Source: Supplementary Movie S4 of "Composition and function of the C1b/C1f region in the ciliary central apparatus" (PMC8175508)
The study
The authors use genetics, proteomics and microscopy in the ciliate Tetrahymena thermophila to study proteins of the C1b/C1f projections on the central microtubules of motile cilia, and their role in ciliary beating.

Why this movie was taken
It belongs to a set of high-speed recordings of beating cilia in wild-type and mutant cells. Here the targeted gene is CFAP246, encoding a leucine-rich-repeat protein; complete deletion could not be obtained, so these cells are a knockdown made by the coDeletion method. One greyscale panel, apparently transmitted light, with no fluorescent marker, shows part of a cell with cilia projecting from its surface. There are 24 frames of 250 x 250 pixels; frame rate and scale are not given, and no clock or scale bar is visible.

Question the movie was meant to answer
How do the cilia of these cells move over the course of a beat, and how does this compare with wild type?

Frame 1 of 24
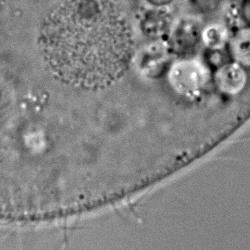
This Tetrahymena cell swims with rows of motile cilia, each rooted in a cortical basal body. In motile cilia generally, dyneins slide the outer doublets against one another, and the central pair with its projections, signalling through radial spokes, helps determine which dyneins pull and when. That switching gives a ciliate's stiff, extended power stroke followed by a bent recovery stroke swept close to the surface, with neighbours slightly out of phase as a metachronal wave. CFAP246 is studied here as part of the C1b/C1f region, so its knockdown asks whether losing some of this protein distorts the waveform or its coordination.

The cell looks intact: a large granular body, most likely the macronucleus, lies beside crowded food vacuoles with particulate contents, and the smooth cortex carries closely spaced short rods, probably docked mucocysts or basal-body-associated structures. Cilia do assemble on this cell. A few stand out from the lower edge, one nearly perpendicular, while others lean or lie almost flat along the flank, where they merge into a pale band. The neighbours therefore hold different postures, compatible with different beat phases, but one frame cannot separate stroke direction, weak coordination or stalled cilia.

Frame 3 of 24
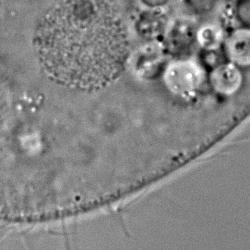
The cilia are beating, so the knockdown has not frozen them all. One cilium midway along the exposed edge leans back over the surface at first, then rises to stand more steeply and shows a longer, gently curved shaft. That is mostly its own motion: the macronucleus, vacuoles and cortex all shift together by a smaller amount, as expected of a whole cell drifting or gliding. Because this cilium's apparent length also changes, part of its swing probably passes through the focal plane.

The nearly perpendicular cilium farther along the edge instead tilts slightly the other way, toward the cilia lying along the flank, which stay close to the cortex while their free ends change curvature. Neighbouring axonemes are therefore at different points of the cycle, presumably with dyneins active on different doublets. Without a full beat or a wild-type reference, power and recovery strokes cannot be assigned, nor metachrony told from poor coordination.

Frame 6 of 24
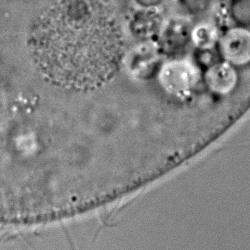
The mid-edge cilium sweeps through the upright position: its free end points toward the flank-lying cilia at first, passes roughly perpendicular, and finishes angled the opposite way, a swing of about 50 degrees in which most of the shaft stays nearly straight. The macronucleus, vacuoles and cortex shift together by much less, so cell drift alone cannot produce it. Dynein-driven doublet sliding is still moving this axoneme, and a stiff, extended sweep is what a power stroke looks like in wild-type Tetrahymena (PMC6208767), so this is probably one, directed away from the flank.

At the same time the neighbouring near-perpendicular cilium keeps tilting toward the flank. Opposite swings side by side could mean opposite halves of the beat, as a steep metachronal wave might give, or loosened coordination if CFAP246 loss disturbs central-pair control of dynein switching.

The swinging cilium acquires a forked, kinked outline, but probably not from its own waveform. A second shaft lying along the surface toward the flank ends in a dark spot that slides up to the swinging cilium, and the fork appears where they meet. The cilia farther up the flank stay close to the cortex and change little.

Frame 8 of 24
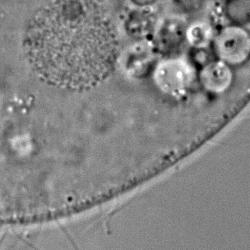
A hooked profile beside the flank opens outward, as expected of a cilium finishing an unbending phase. Its free end, first hooked back toward the cell's flank, opens until it points away from the cell. A shaft lying along the surface meets the base of the hook, so this could be one sharply bent axoneme, but it is more probably two cilia: the opened part is also seen continuing toward the cortex at its own root. In ciliates generally, the recovery stroke carries a bend from base to tip and leaves the cilium extended for the next power stroke, so the opening is probably late recovery. If so, these axonemes can still shift dynein activity along their length despite reduced CFAP246.

The mid-edge shaft fades, leaving only a faint oblique trace, while the hooked cilium stays sharp. The trace lies still farther in the direction of the earlier sweep, close to the surface, so that cilium has probably completed its swing away from the flank while moving out of focus.

The near-perpendicular cilium leans farther toward the flank even as its base drifts the other way with the cell, so its excursion is slow but sustained. Neighbours still differ in phase, but the role of the knockdown cannot be judged without wild type.

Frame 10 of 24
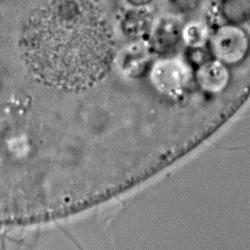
The opened cilium beside the flank passes from view. Its free end extends a little farther outward, then the sharp profile is gone by the current frame, leaving only pale, broken traces. The axoneme has probably swung through the focal plane, as a three-dimensional ciliary beat would allow. This could be the switch from recovery to power stroke, but its loss is not evidence of a sudden switch: the whole cell also drifts about three times farther in this last step than in the one before, so the two steps probably span unequal times. The surface-lying shaft beside it shortens, and a small bend now lies near the cortex closer to the flank, as if that axoneme were starting to change shape.

Farther up the flank, another cilium now extends a long, gently curved shaft away from the cortex, where only a faint line showed before. Flank cilia are therefore not permanently stalled against the cell. At the opposite end of the exposed edge, cilia also change angle, while the formerly near-perpendicular one keeps tilting slowly toward the flank. Neighbours are in different phases, so activity is retained despite the knockdown; whether their timing is coordinated remains open.

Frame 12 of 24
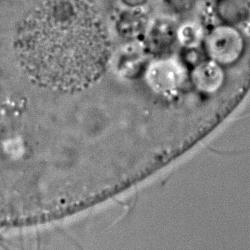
Several neighbouring axonemes are changing bend at once, each at its own phase, so dynein-driven sliding is still being turned into bending along this knockdown cell. Midway along the exposed edge, the pale broken traces sharpen into a bent profile: a short shaft with a bright end leaves the cortex and points toward the flank, and its end overlies a second, smoothly curved cilium rooted closer to the flank, whose outer part trails back toward the lower cilia. Two overlapping cilia explain this better than one sharply kinked axoneme. The curved one, with its inner part upright and its outer part lagging, may be early in a recovery stroke.

The long flank cilium keeps its gentle curve and moves little beyond the cell's steady drift. Between it and the curved pair, a dark ciliary end lifts slightly away from the cortex. At the lower end, curved, crossing cilia give way to two upright, nearly parallel shafts, while the formerly near-perpendicular cilium grows fainter, probably leaving the focal plane. The parallel pair suggests some local phase matching survives, but could also be coincidence.

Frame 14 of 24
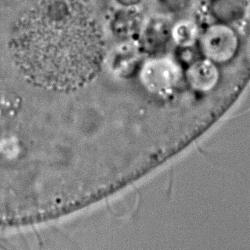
Neighbouring axonemes are still bending at several different phases. The paired shafts at the lower end both lean progressively toward the flank while the cell drifts the other way. Their shared tilt modestly strengthens the case for local phase matching, meaning that some hydrodynamic or basal coupling probably survives the knockdown.

Midway along the edge, the bent profile rounds into a closed loop, formed by two shafts with separate bases that curve toward each other. This supports two overlapping cilia over one kinked axoneme. The lower one's bend now lies farther from the cortex, as expected if a bend is travelling outward, although the crossing makes this uncertain.

The long flank cilium, nearly static before, now loses its outer length from view and keeps only a short, more perpendicular base, so it is probably swinging up and out of focus. Between it and the loop, a cilium that was only a short stub extends as a long, nearly straight shaft. That could be power-stroke posture, but the stroke direction is still unproven.

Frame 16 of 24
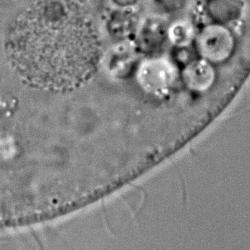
The loop midway along the edge opens as its cilia change shape separately. It first enlarges, with a pale line crossing it. By the current frame the lower cilium has unbent into a long, gently curved shaft, while the upper one leans toward the flank and hooks sharply back near its middle. A third pale shaft is visible between them, so probably three axonemes overlap here. Unbending beside a sharp hook suggests that dynein activity is distributed differently along near neighbours, although tilt through focus could alter both profiles.

The nearly straight cilium farther up swings toward the flank, against the cell's drift. Its inner part leads and its outer shaft curves back behind it, while the point where it emerges from the pale band along the cortex also moves flankward. Fluid drag or an active bend could produce that lag. A base that leads and a tip that trails fit a recovery stroke better than the stiff sweep of a power stroke, but the hidden inner part leaves this unproven. Its flank neighbour shrinks to a stub, probably leaving focus. These knockdown axonemes still form and release bends; their waveform can't be called normal without wild type.

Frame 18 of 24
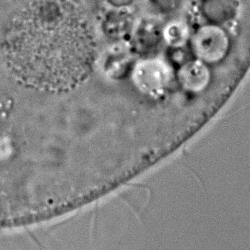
A bend is travelling outward along the hooked cilium, the clearest sign so far that knockdown axonemes still pass dynein-driven bending from base to tip. The nearly straight stretch above its base lengthens toward the flank, against the cell's drift, while the hooked-back end shortens; the crest of the hook moves steadily flankward. This fits a recovery stroke, although tilt through focus could also alter those lengths.

The cilium farther up also sweeps toward the flank and lies closer to the surface, its outer shaft still trailing, while the pale shaft between the others leans that way more modestly. The lower cilium swings oppositely, by about 25 degrees, becoming nearly straight and paler as it probably leaves focus; its turn exceeds the drift. A straight sweep away from the flank beside bent sweeps toward it is what power and recovery strokes look like in wild-type Tetrahymena, where the power stroke is stiff and the recovery stroke bends along the surface (PMC6208767). The two directions are therefore probably power away from the flank and recovery toward it. Opposed swings among neighbours could still be metachrony or loose timing.

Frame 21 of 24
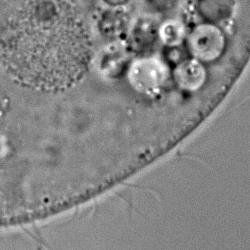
The hooked cilium completes an unbending sequence: its near-cortex shaft lengthens toward the flank while the hook opens over successive frames, leaving a long, gentle arc with the free end pointing outward. The cell drifts the other way, so drift cannot explain this. The root stays in place on the cortex, so the same cilium can be followed as its bend passes out toward the tip, which strengthens the recovery-stroke reading in a knockdown axoneme.

The cilium farther up keeps swinging steadily toward the flank and now lies closer to the surface, its tip trailing. Below the hooked cilium, the pale shaft bends partway along, although a second shaft crosses it. The next cilium down goes the other way: straight at first, it tilts farther from the flank and shortens, then appears as a short curved profile, through bending, tilt out of focus or replacement by a neighbour. It is probably ending a power stroke. Below it, a pale shaft comes to lie flat along the cortex.

Along this edge, the upper cilia could thus be at graded recovery stages while the one below them is in the opposite half of the beat. That modestly favours metachrony over random timing, but normal coordination cannot be judged without wild type.

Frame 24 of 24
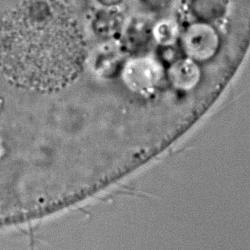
The cilia carry on the sweep toward the flank, and the upper ones reach its end: bends leave their tips and the shafts straighten near the surface. On the uppermost cilium, the trailing outer shaft flattens first, then turns to point along the flank. Next to it, the formerly hooked cilium loses most of its arc. The bent pale shaft below straightens and leans in alongside it. All this runs against the cell's drift, so active bending probably drives it.

Farther down, two curved profiles still curl away from the flank, then lean toward it as short shafts with bright ends, probably as their outer parts tilt through focus. This order, late stages above and earlier ones below, strengthens the case for metachrony, though cilia at the lowest end still cross.

These knockdown cilia thus propagate bends with partly ordered phases. No single cilium can be followed through a full beat, so neither frequency nor a waveform defect can be judged without timing and wild type.

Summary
Tetrahymena cilia beat when dyneins slide their outer doublets and the central apparatus helps decide which dyneins act, so that sliding becomes travelling bends. In this CFAP246-knockdown cell, cilia assemble and stay active throughout. No clock is given, so times are frame numbers, and the frames are probably unevenly spaced: cell drift and ciliary change alternate between larger and smaller steps. In frames 3–6 a nearly straight cilium swings about 50 degrees away from the flank. In frames 6–9 a hooked profile opens, probably a second cilium crossing others, and is lost from focus by frame 10, while a long flank cilium appears. By frames 12–16 overlapping cilia form a loop, which opens as one shaft straightens and another hooks. From frame 16 to 21 the hook moves outward and opens on a fixed root, the best evidence for base-to-tip bend propagation, while the cilium below sweeps the other way as a nearly straight shaft. By frame 24 the upper cilia lie straighter near the surface, while those below are at other stages, consistent with metachrony. The macronucleus, vacuoles and cortex drift steadily away from the flank. Straight sweeps away from the flank and bent sweeps toward it match the power and recovery strokes described for wild-type Tetrahymena (PMC6208767), so those directions are probable, though cell polarity is not shown.

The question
The movie answers this partly. Knockdown cilia make extended sweeps one way (frames 3–6 and 16–20) and return by a bend that travels outward near the surface (frames 16–21), with neighbours at partly ordered phases (frames 18–24). They are therefore neither paralysed nor permanently straight. Crossing cilia and movement through focus prevent me from following one identified cilium through a whole beat. The comparison with wild type is not answered within this movie. In the set's probable wild-type recording, ciliary postures tend to recur weakly about every 15 frames, whereas here no recurrence appears within about 20; without frame rates, and with uneven sampling here, that is not a measure of slower beating. There is no scale, and residual CFAP246 in this cell is unknown. Normal frequency, waveform or coordination cannot be claimed, nor a defect.

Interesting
1. The ciliary array in frame 24 superficially resembles frame 1: one cilium stands nearly perpendicular and short, bright-ended shafts lean toward the flank. Once drift is removed the two arrays do not match in position, so the movie does not show a completed beat; bright ends may simply mark cilia whose tips reach focus at the same phase. Confidence is low. Longer, evenly sampled recordings at a known frame rate, with kymographs in the cell's own frame, would test periodicity.

2. The cell drifts in the same direction as the sweep that looks like a power stroke. A swimming cell should move opposite to its power stroke, so either my stroke assignment is wrong or flow, rotation or another ciliary field moves the cell. The drift is clear, nearly a fifth of the field width over the movie; its cause is not. Tracer beads and known cell polarity would separate these.

3. Vacuoles contain particulate material. If they are food vacuoles, oral cilia probably supported feeding at some point, perhaps because knockdown is partial. Confidence is moderate for their identity, low for the inference. Timed ink uptake alongside CFAP246 quantification and wild-type controls would test it.

